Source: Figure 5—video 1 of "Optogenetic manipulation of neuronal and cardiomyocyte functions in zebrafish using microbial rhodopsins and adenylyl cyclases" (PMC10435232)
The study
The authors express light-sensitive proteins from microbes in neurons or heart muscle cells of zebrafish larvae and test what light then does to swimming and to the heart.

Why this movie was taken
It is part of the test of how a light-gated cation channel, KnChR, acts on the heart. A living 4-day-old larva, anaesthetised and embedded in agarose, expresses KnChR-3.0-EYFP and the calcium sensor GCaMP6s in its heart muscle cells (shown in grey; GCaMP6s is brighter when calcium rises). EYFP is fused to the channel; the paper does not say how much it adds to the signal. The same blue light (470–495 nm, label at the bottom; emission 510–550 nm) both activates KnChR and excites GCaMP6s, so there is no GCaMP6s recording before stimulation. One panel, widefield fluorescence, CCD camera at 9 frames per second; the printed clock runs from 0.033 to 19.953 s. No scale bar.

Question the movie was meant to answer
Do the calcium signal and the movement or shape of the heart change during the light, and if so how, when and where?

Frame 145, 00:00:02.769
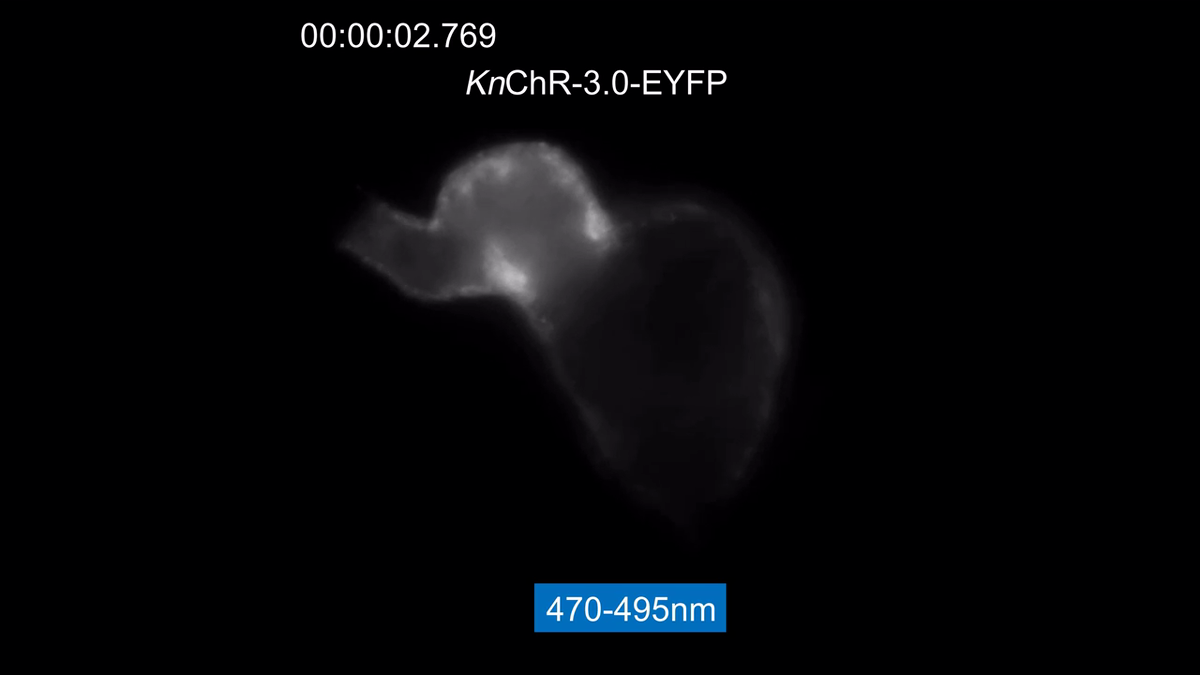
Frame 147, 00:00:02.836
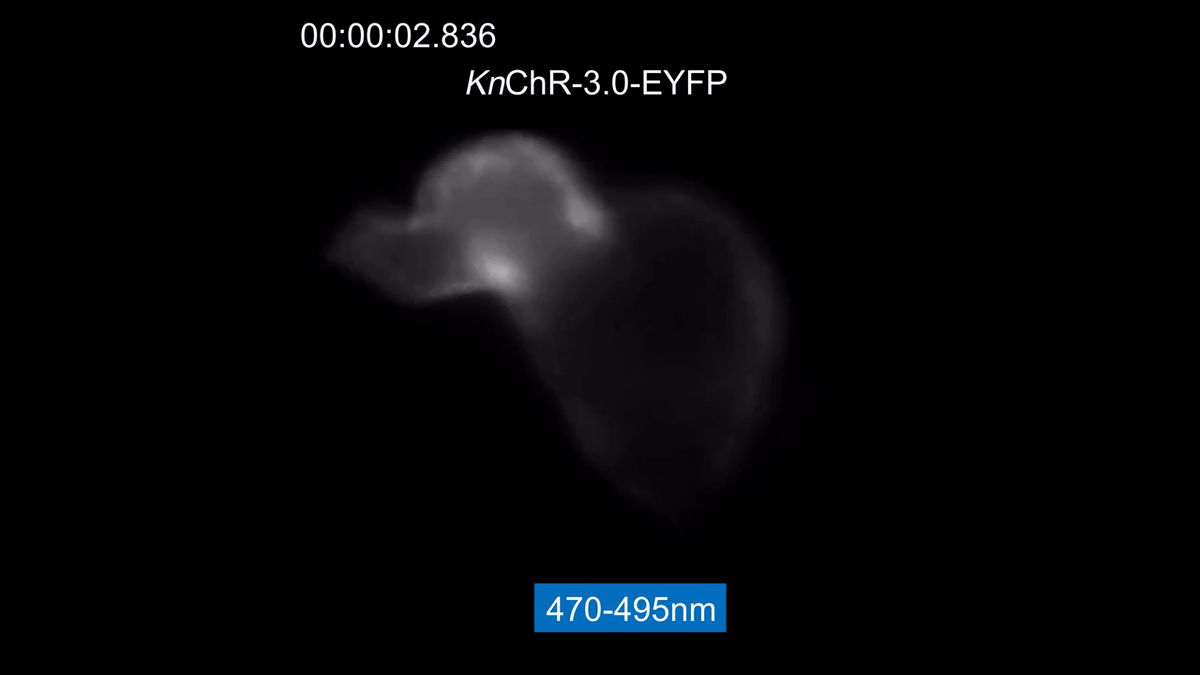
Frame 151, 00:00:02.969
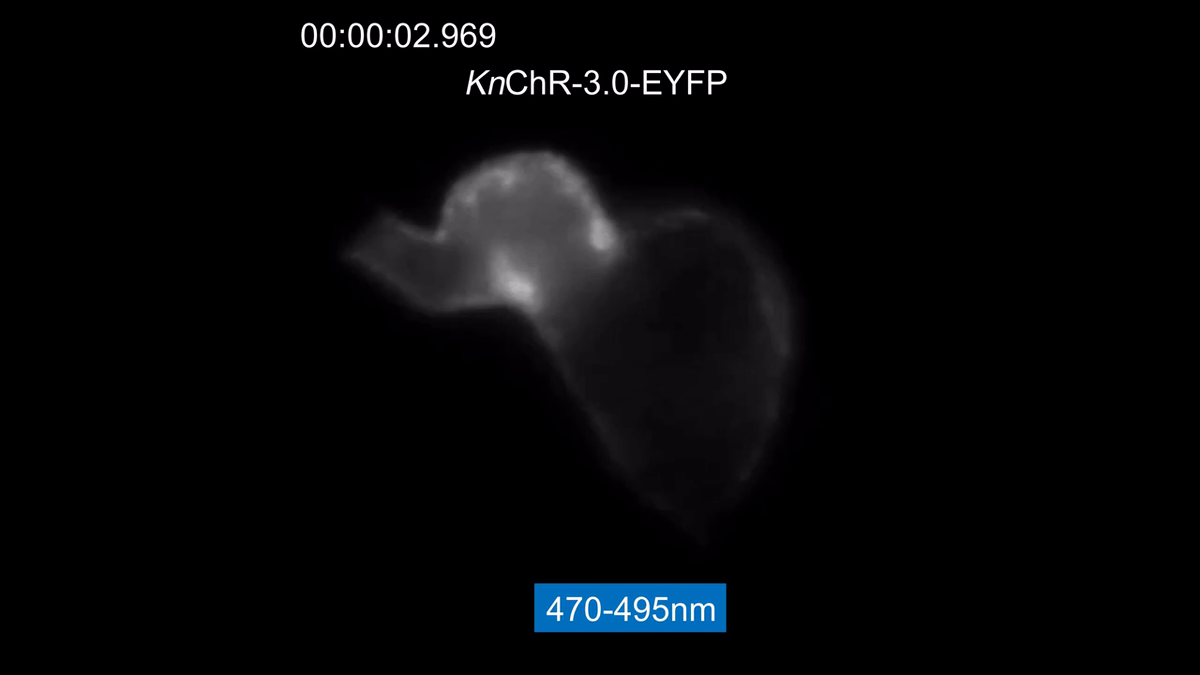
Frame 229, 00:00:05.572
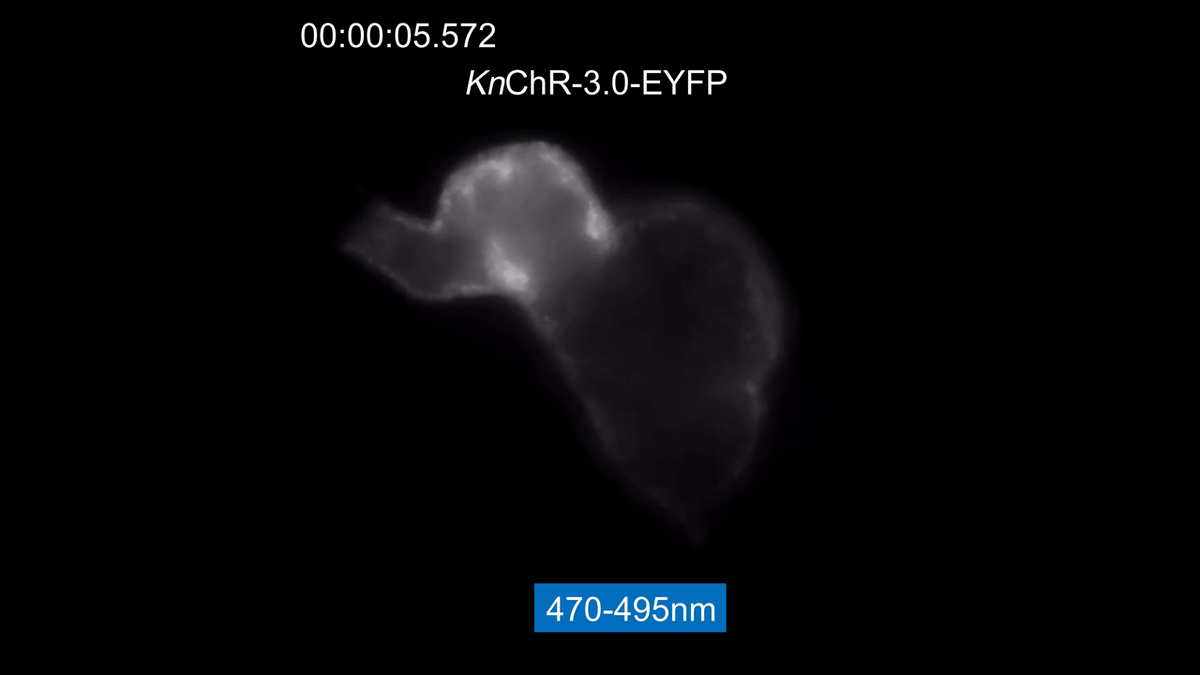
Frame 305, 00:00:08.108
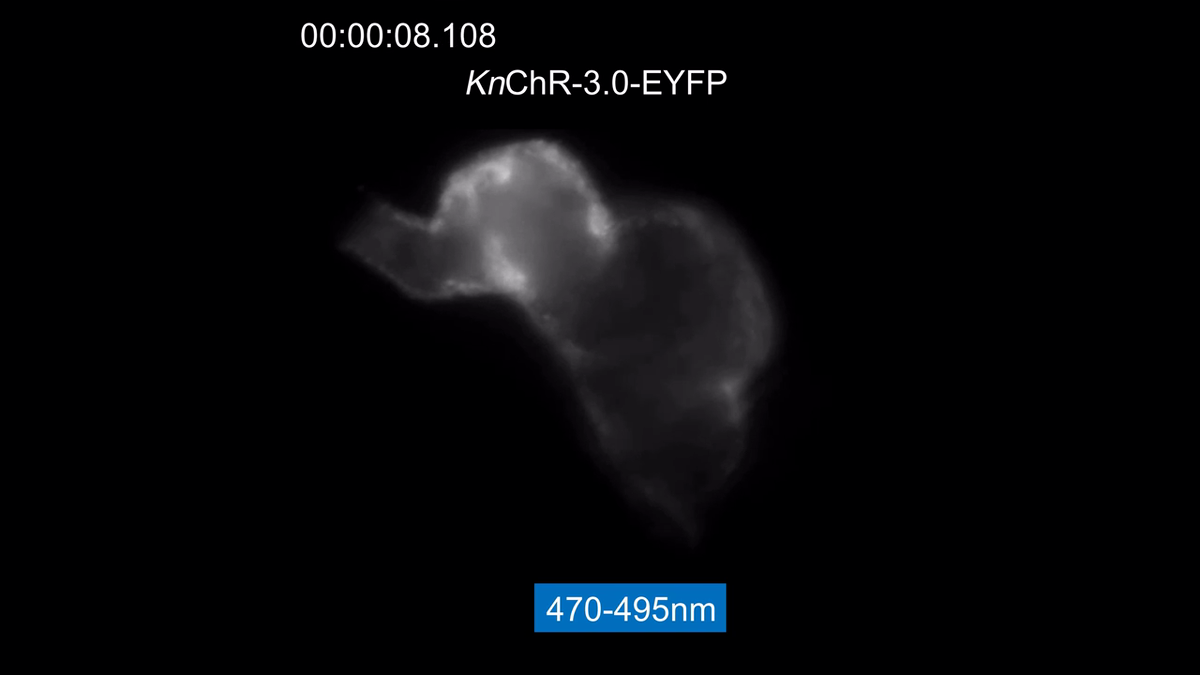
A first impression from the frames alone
A fixed ventricular hot spot brightens for about 17 s, starts before the chamber changes shape, and produces little shortening. Seen: discrete patches in the shoulder rise from about 3 s, before the ventricle tilts at about 8.5-9 s. They more than double, merge and saturate, and do not spread across the dome as a wave. The ventricle hardly narrows except beside the outflow. Inference: local calcium loading that is uncoupled from chamber-scale force, or a small domain with more KnChR or GCaMP6s or weaker calcium removal. Early trabecular muscle could handle calcium differently from the outer wall. Bleaching works against a rise, and compaction cannot explain its early part well. EYFP, focus and haze still limit the calcium reading.

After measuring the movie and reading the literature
Calcium signal rises unevenly across a light-stimulated ventricle
In one movie of one zebrafish larva whose heart muscle carries a light-gated channel, the calcium-sensor signal about doubles in the outflow-side half of the ventricle but hardly changes at first on the side facing the atrium, and the ventricle shortens only a little.

Several tests cannot be run. No second KnChR larva with GCaMP6s is available, neither KnChR nor GCaMP6s was mapped in this animal, and force was not recorded. What follows describes one ventricle, and its cause is untested.

A cation channel opened by blue light should depolarise heart muscle and stop the beat. The first reader saw a ventricular hot spot brighten for about 17 s with little shortening. The brightening is real. Following the tissue, 33 of 43 tiles in the outflow-side half rise more than 1.2-fold by 8 s, against 0 of 44 in the half facing the atrium. Two of three shoulder patches more than double; the third saturates. The shoulder does not compact, and by 8 s the ventricle has barely deformed.

The description needs correcting. It is a broad gradient: wall beside the patches rises as much, which leaves a trabecular origin unsupported. It begins before 3 s, when the outflow half holds steady while 40 of 44 AV-side tiles fade. The AV side itself starts to rise later. The largest fold change is in the atrium, where folding contributes. The ventricle shortens by 5–13% on most axes, and lengthens slightly on one; its late 'tilt' is mostly displacement while the atrium shrinks to 0.64 of its area. That the atrium pulls it is inferred. Calcium uncoupled from force is not established.

A calcium reading is reasonable. Through the same filters a GtACR1 heart shows no rise in 142 of 142 tiles and no regional gradient, though it is a different animal and view. Rhodopsin-negative controls fall by more than half. KnChR conducts calcium itself. AV-side tiles fade early, which argues against a steady EYFP signal hiding their response. Uneven channel or sensor remains at least as likely a cause as an intrinsic regional difference.

The paper reports the rise and contraction from one whole-heart region and never uses the words atrium, ventricle or chamber. Its Fig. 5E shows six trials that dip and then rise, of which only one ends clearly above its start; this movie matches that one. Figure 5 supplements show arrest timing only. The nearest opened paper, Kopton 2018, found region-dependent depolarisation following patchy GtACR1 in adult zebrafish ventricle. What remains new is a calcium-sensor gradient in one larva: a new case of a known kind, to be tested by repeating across larvae and dividing by local KnChR and GCaMP6s.

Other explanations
1) Uneven GCaMP6s:EYFP mix with uniform calcium: about 15%. For: EYFP passes the same filter; AV spots are bright and flat later. Against: AV-half tiles lose 19% early (40 of 44 fall more than 5%), so they are not dominated by a steady, insensitive dye, and the early fall and late rise share one gradient (rho 0.85). Not excluded, since EYFP was not measured.
2) Compaction or folding: under 5% for the shoulder (area 1.00–1.05; A–B distance 34–35 px), but a clear contributor in the atrium (area 0.64). Out-of-plane thickening untested.
3) Focus, haze or axial rotation: about 10%. For: jerks and a late 27–30 px displacement. Against: a 75x55 px box rises 1.36x by 8 s, before that displacement. Haze probably adds to the face-on wall.
4) Display scaling: unlikely. The movie's whole-heart trace (dip −0.22, end +0.51) differs in size from the top Fig. 5E trace (about −0.13, +0.33) but has the same shape and early kinks; a camera offset would explain the difference (inferred, not tested).
5) Specifically trabecular calcium handling: 5–10%. Patches and face-on wall rise together, and widefield cannot identify trabeculae.

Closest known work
Nearest: PMC6304430 Kopton 2018 (opened, passages): heterogeneous GtACR1-eGFP in adult zebrafish ventricle; sustained light depolarises high-expression regions and locally blocks action potentials in 3 of 7 hearts. Same: regional response to sustained optogenetic depolarisation, tied to expression. Differs: voltage not calcium, adult, anion channel. What is left as new: a graded calcium-sensor rise across one larval ventricle under a cation channel, n = 1.
PMC10435232 (opened): same movie, whole-heart only.
PMC7902849 (opened, passages): KnChR passes Ca2+; cultured cells.
PMC2430899 Chi 2008 (opened, passages): at 100 hpf ventricular calcium activation starts along trabeculae, outer curvature to base; beat timing, not sustained load.
PMC5747520 Weber 2017 (opened, passages): calcium rise time varies inflow to outflow at 36–52 hpf; uncoupled beating hearts.
PMC4161048 (opened, passages): chamber-specific; no within-ventricle gradient found in the passages.
PMC8733579 review (opened, passages): no regional calcium loading found.
PMC5962599 (abstract only): second-heart-field cells at the arterial pole; a lead only.

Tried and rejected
Compaction of the shoulder; focus on small patches alone; resting brightness as predictor; confinement to patches; general outflow-to-AV fading gradient under these filters (none in GtACR1); tilt as ventricular contraction (mostly translation); a 3 s onset. Discarded methods: intensity-threshold outline, which follows brightness; phase-correlation shifts, used only to locate jerks; Fig4-video2 as a shortening calibration, whole-larva view.

